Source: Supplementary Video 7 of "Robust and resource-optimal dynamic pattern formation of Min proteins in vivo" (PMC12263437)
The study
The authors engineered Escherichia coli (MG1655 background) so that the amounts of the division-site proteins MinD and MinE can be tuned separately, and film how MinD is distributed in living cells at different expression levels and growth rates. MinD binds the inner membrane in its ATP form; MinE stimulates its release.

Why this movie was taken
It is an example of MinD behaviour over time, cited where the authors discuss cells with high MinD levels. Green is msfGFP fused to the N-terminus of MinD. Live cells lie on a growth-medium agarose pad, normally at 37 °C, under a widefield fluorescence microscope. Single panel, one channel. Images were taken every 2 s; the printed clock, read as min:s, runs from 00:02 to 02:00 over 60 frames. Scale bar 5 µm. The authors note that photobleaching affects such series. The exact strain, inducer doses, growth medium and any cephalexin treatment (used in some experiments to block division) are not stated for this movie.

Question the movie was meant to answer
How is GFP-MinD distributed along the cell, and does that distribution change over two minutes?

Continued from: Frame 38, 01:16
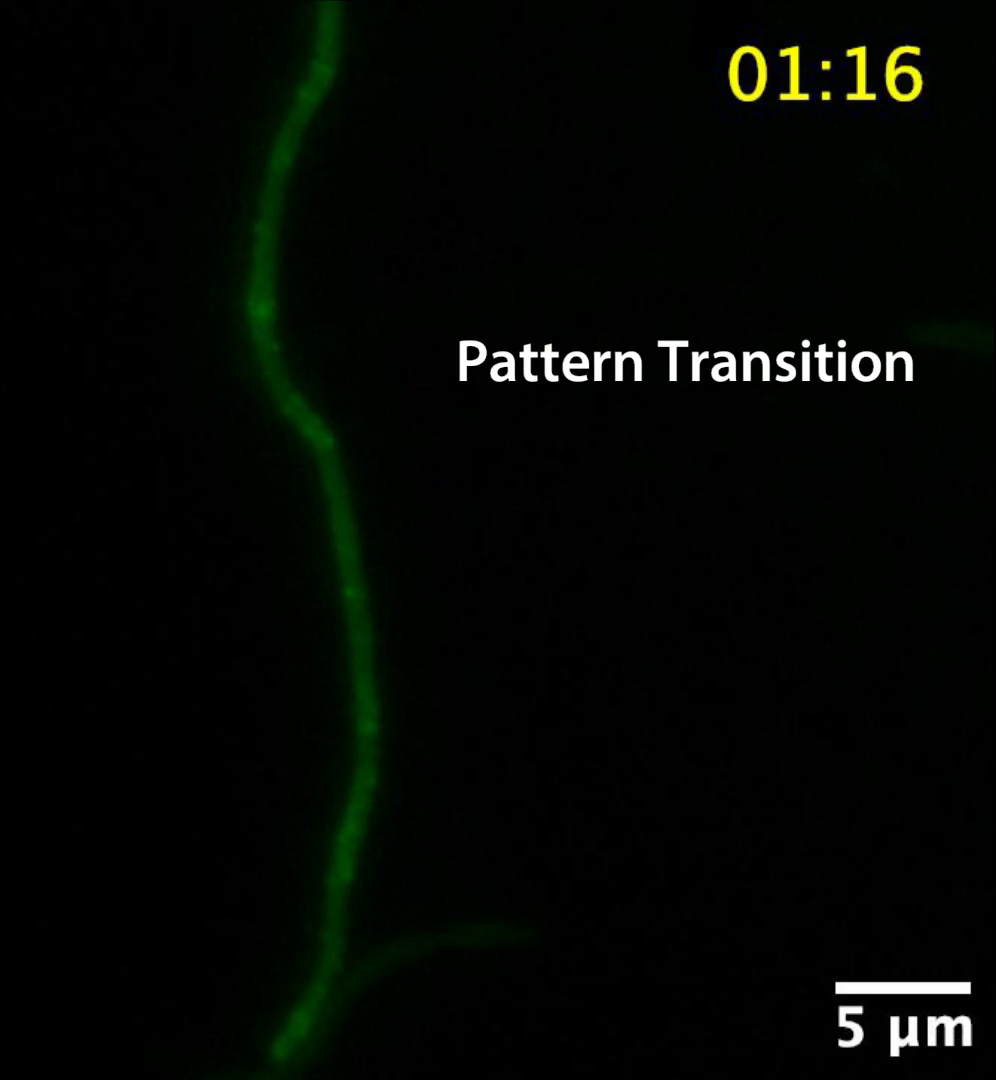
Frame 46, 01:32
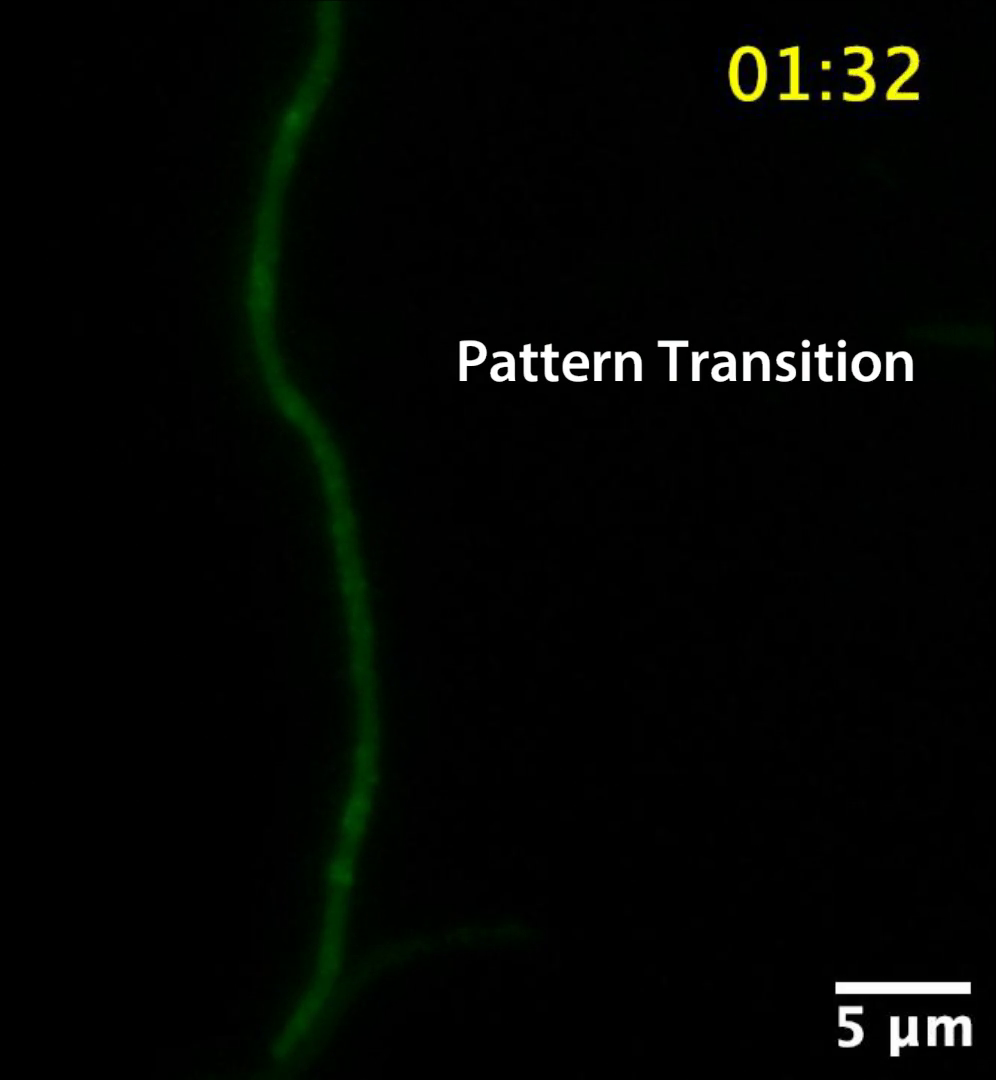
The filament keeps cycling MinD, but the bend is not simply fed from below. MinD was already gathered at the bend while the kink was rich; as the kink empties by 01:18, the bend zone spreads about 2 µm down toward it and peaks in a bright focus at 01:22. This zone disperses over the next few seconds, clearing first on its lower side and leaving MinD on the upper side of the bend by 01:30, when some also returns to the kink. MinD thus advances downward from the bend and upward from mid-filament, so the two wave directions meet in this region. Probably MinE released from one zone restrains the other, but MinE is unseen.

Above the neighbour's contact, stretches still take turns. MinD holds a zone until about 01:22, fades there and gathers 3–5 µm lower by 01:30–01:32, where it last peaked at about 01:14. That 18–20 s return matches the cycle seen earlier and favours renewal of a recurrent site over steady travel in this interval. Clusters also form well above the bend by 01:32. No stretch empties of MinD, so the weak waves have not been replaced by a distinct new pattern.

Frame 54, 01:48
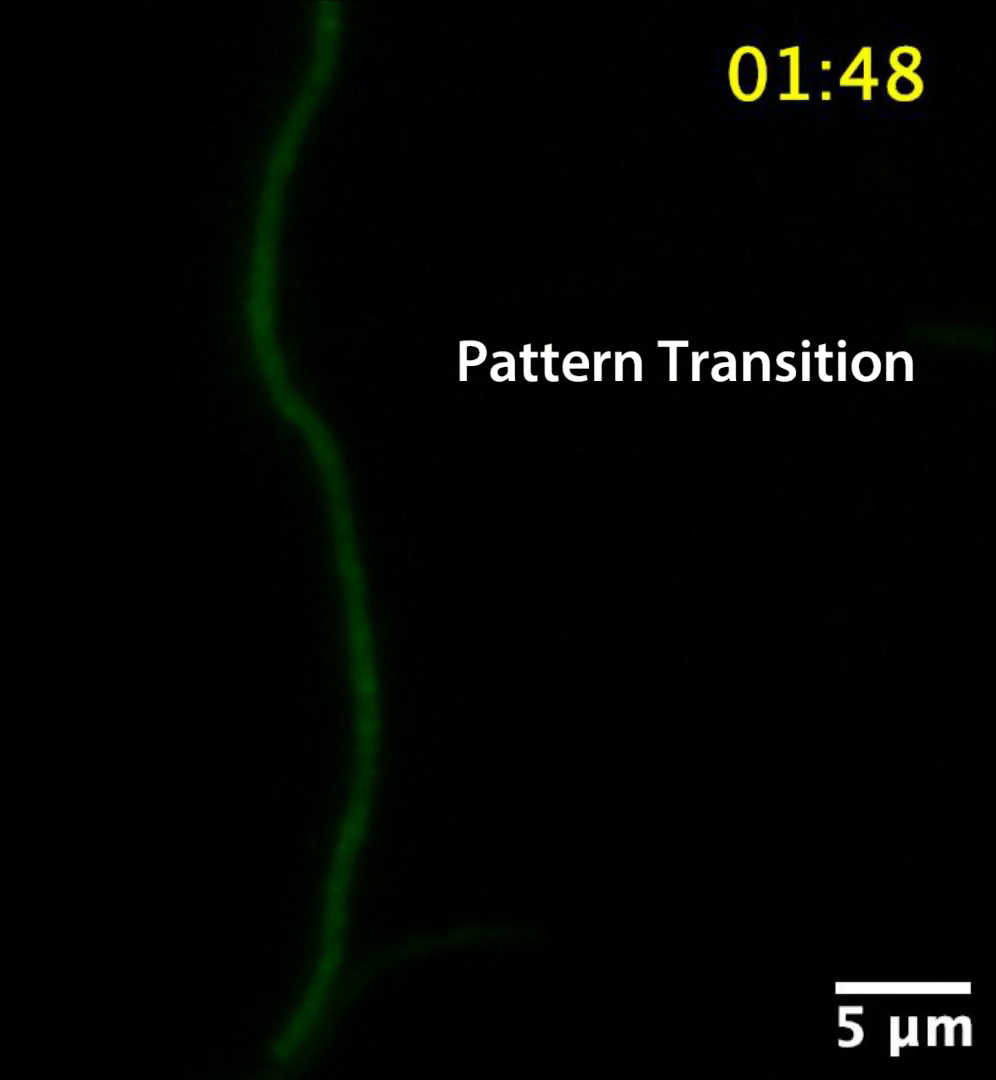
The filament passes MinD upward above the neighbour's contact while, well above the bend, MinD shifts the opposite way. In the lower stretch, clusters spread up from 01:34 as the lower foci fade, and by 01:40 a focus has formed 4–5 µm higher, at roughly 0.5 µm/s. It sits on a site that also held MinD at 00:18 and 00:42, holds until 01:46, thickens into a short bar and fades over the next few seconds. By 01:42 MinD has regained a site some 7–8 µm behind it. Upward travel and renewal at favoured sites are therefore probably both real: zones this far apart moving at about 0.4 µm/s would return every 20 s or so, as they have through most of the movie. MinE probably clears each patch once enough has built up.

Meanwhile the zone well above the bend shifts about 2 µm down by 01:42 and fades, and a mid-filament focus comes and goes around 01:36. By 01:48 the contrast is falling, but the cell is not as even as at 00:08: MinD still lingers where the bar was and in a broad zone at the bend.

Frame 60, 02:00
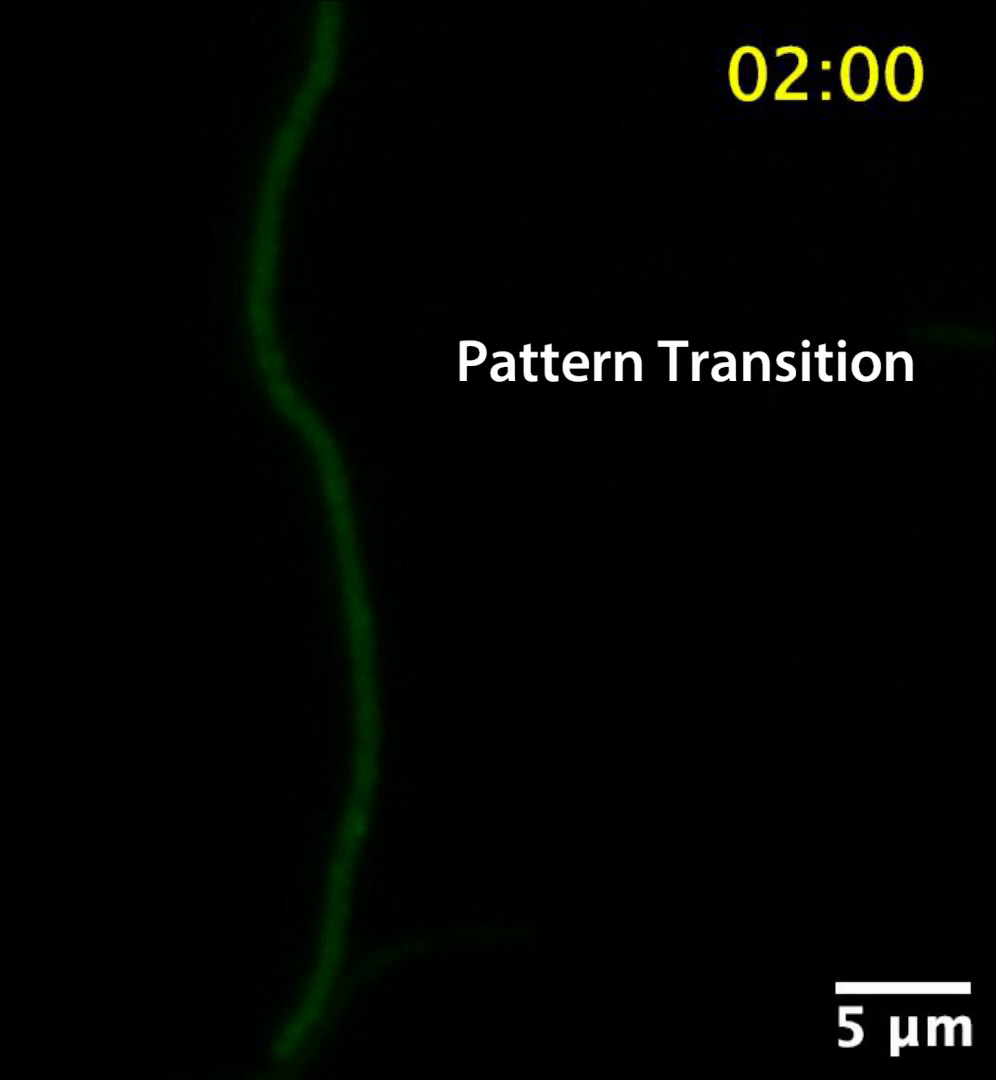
The filament now lets its MinD pattern fade to the most even state since 00:08. MinD still holds clusters at the kink and a focus at the bend from 01:50 to 01:54, but both are nearly gone by 01:58. At 02:00 only faint foci remain, the clearest above the neighbour's contact, 5–6 µm below where the bar dispersed; it fits continued alternation, though one weak focus is thin support.

Earlier lulls, such as 00:46, ended within 2–4 s as the next zones formed. This low contrast lasts most of the final 10 s, so the waves may be weakening, or the movie may end in a longer lull. Bleaching alone is a poor explanation, because it should dim zones and gaps in proportion, but light damage to the Min cycle is possible.

The movie's label calls this a pattern transition. I would guess it refers to the passage from clusters everywhere, through a nearly even state, to weak waves, in a cell near the upper MinD limit for dynamic patterns, where MinE clears only local patches. MinE and protein levels are unseen, so that remains a guess.

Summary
MinD–ATP binds the inner membrane cooperatively, and MinE triggers its release; freed MinD reloads with ATP and rebinds. In this filament, more than 40 µm long, that cycle probably drives shallow waves over a continuous MinD signal. At 00:02 the cell carries clusters along its whole visible length, but loses nearly all by 00:08. By 00:16 MinD has regathered into separate zones. From then on neighbouring stretches, about 4 µm apart, take turns every 10 s or so, and each refills after about 20 s; like zones lie roughly 8 µm apart. The alternation also drifts. MinD shifts toward the lower end until about 00:30; afterwards zones below the kink move mostly upward, at 0.3–0.5 µm/s, while zones above and at the bend move mostly downward. Contrast sinks briefly between exchanges, as at 00:46, and stays low from about 01:52 to 02:00. Individual foci stay put while zones move, which fits local binding and release. Bleaching explains much of the overall dimming.

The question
MinD occupies the entire visible length throughout, without polar caps or cleared gaps, and its finer distribution does change. Clusters cover the filament at 00:02, an almost even signal follows at 00:08, and alternating zones run from about 00:14 to 01:50. The movie therefore answers clearly that the distribution changes, from scattered clusters to a weak, mixed standing and travelling wave. The loss of clusters by 00:08 and their return by 00:16 cannot be simple bleaching. Nor should bleaching alone flatten the final pattern, since zones and gaps should dim together. One cell, no MinE signal and two minutes cannot show a settled end state or its cause.

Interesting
1. MinD waves run in opposite directions in two parts of one cell, upward from below and downward from above, and meet near the bend. Separate wave sources, or local differences in MinE, could cause this. I am fairly confident of the opposing drift from about 00:36, less of its cause. Stochastic models of Min waves also change direction (PMC3854456). Co-imaging labelled MinE and plotting kymographs from straight and bent filaments would test whether curvature matters and whether MinE trails.

2. The filament loses its clusters almost together between 00:02 and 00:08, before any waves appear. Illumination may have disturbed a clustered state, or the cell may have switched spontaneously. Confidence in the cause is low. The cell does not look broader as the clusters vanish, which argues against simple defocus. Varying light dose and delaying imaging, with autofocus, would separate these.

3. MinD repeatedly forms foci or short bars at the same sites, for example one mid-filament site at 00:18, 00:42 and 01:44. Local membrane, nucleoid position or wave spacing could favour sites. I am fairly sure of the returns, unsure of any anchor. Membrane and DNA dyes and longer imaging would test this.

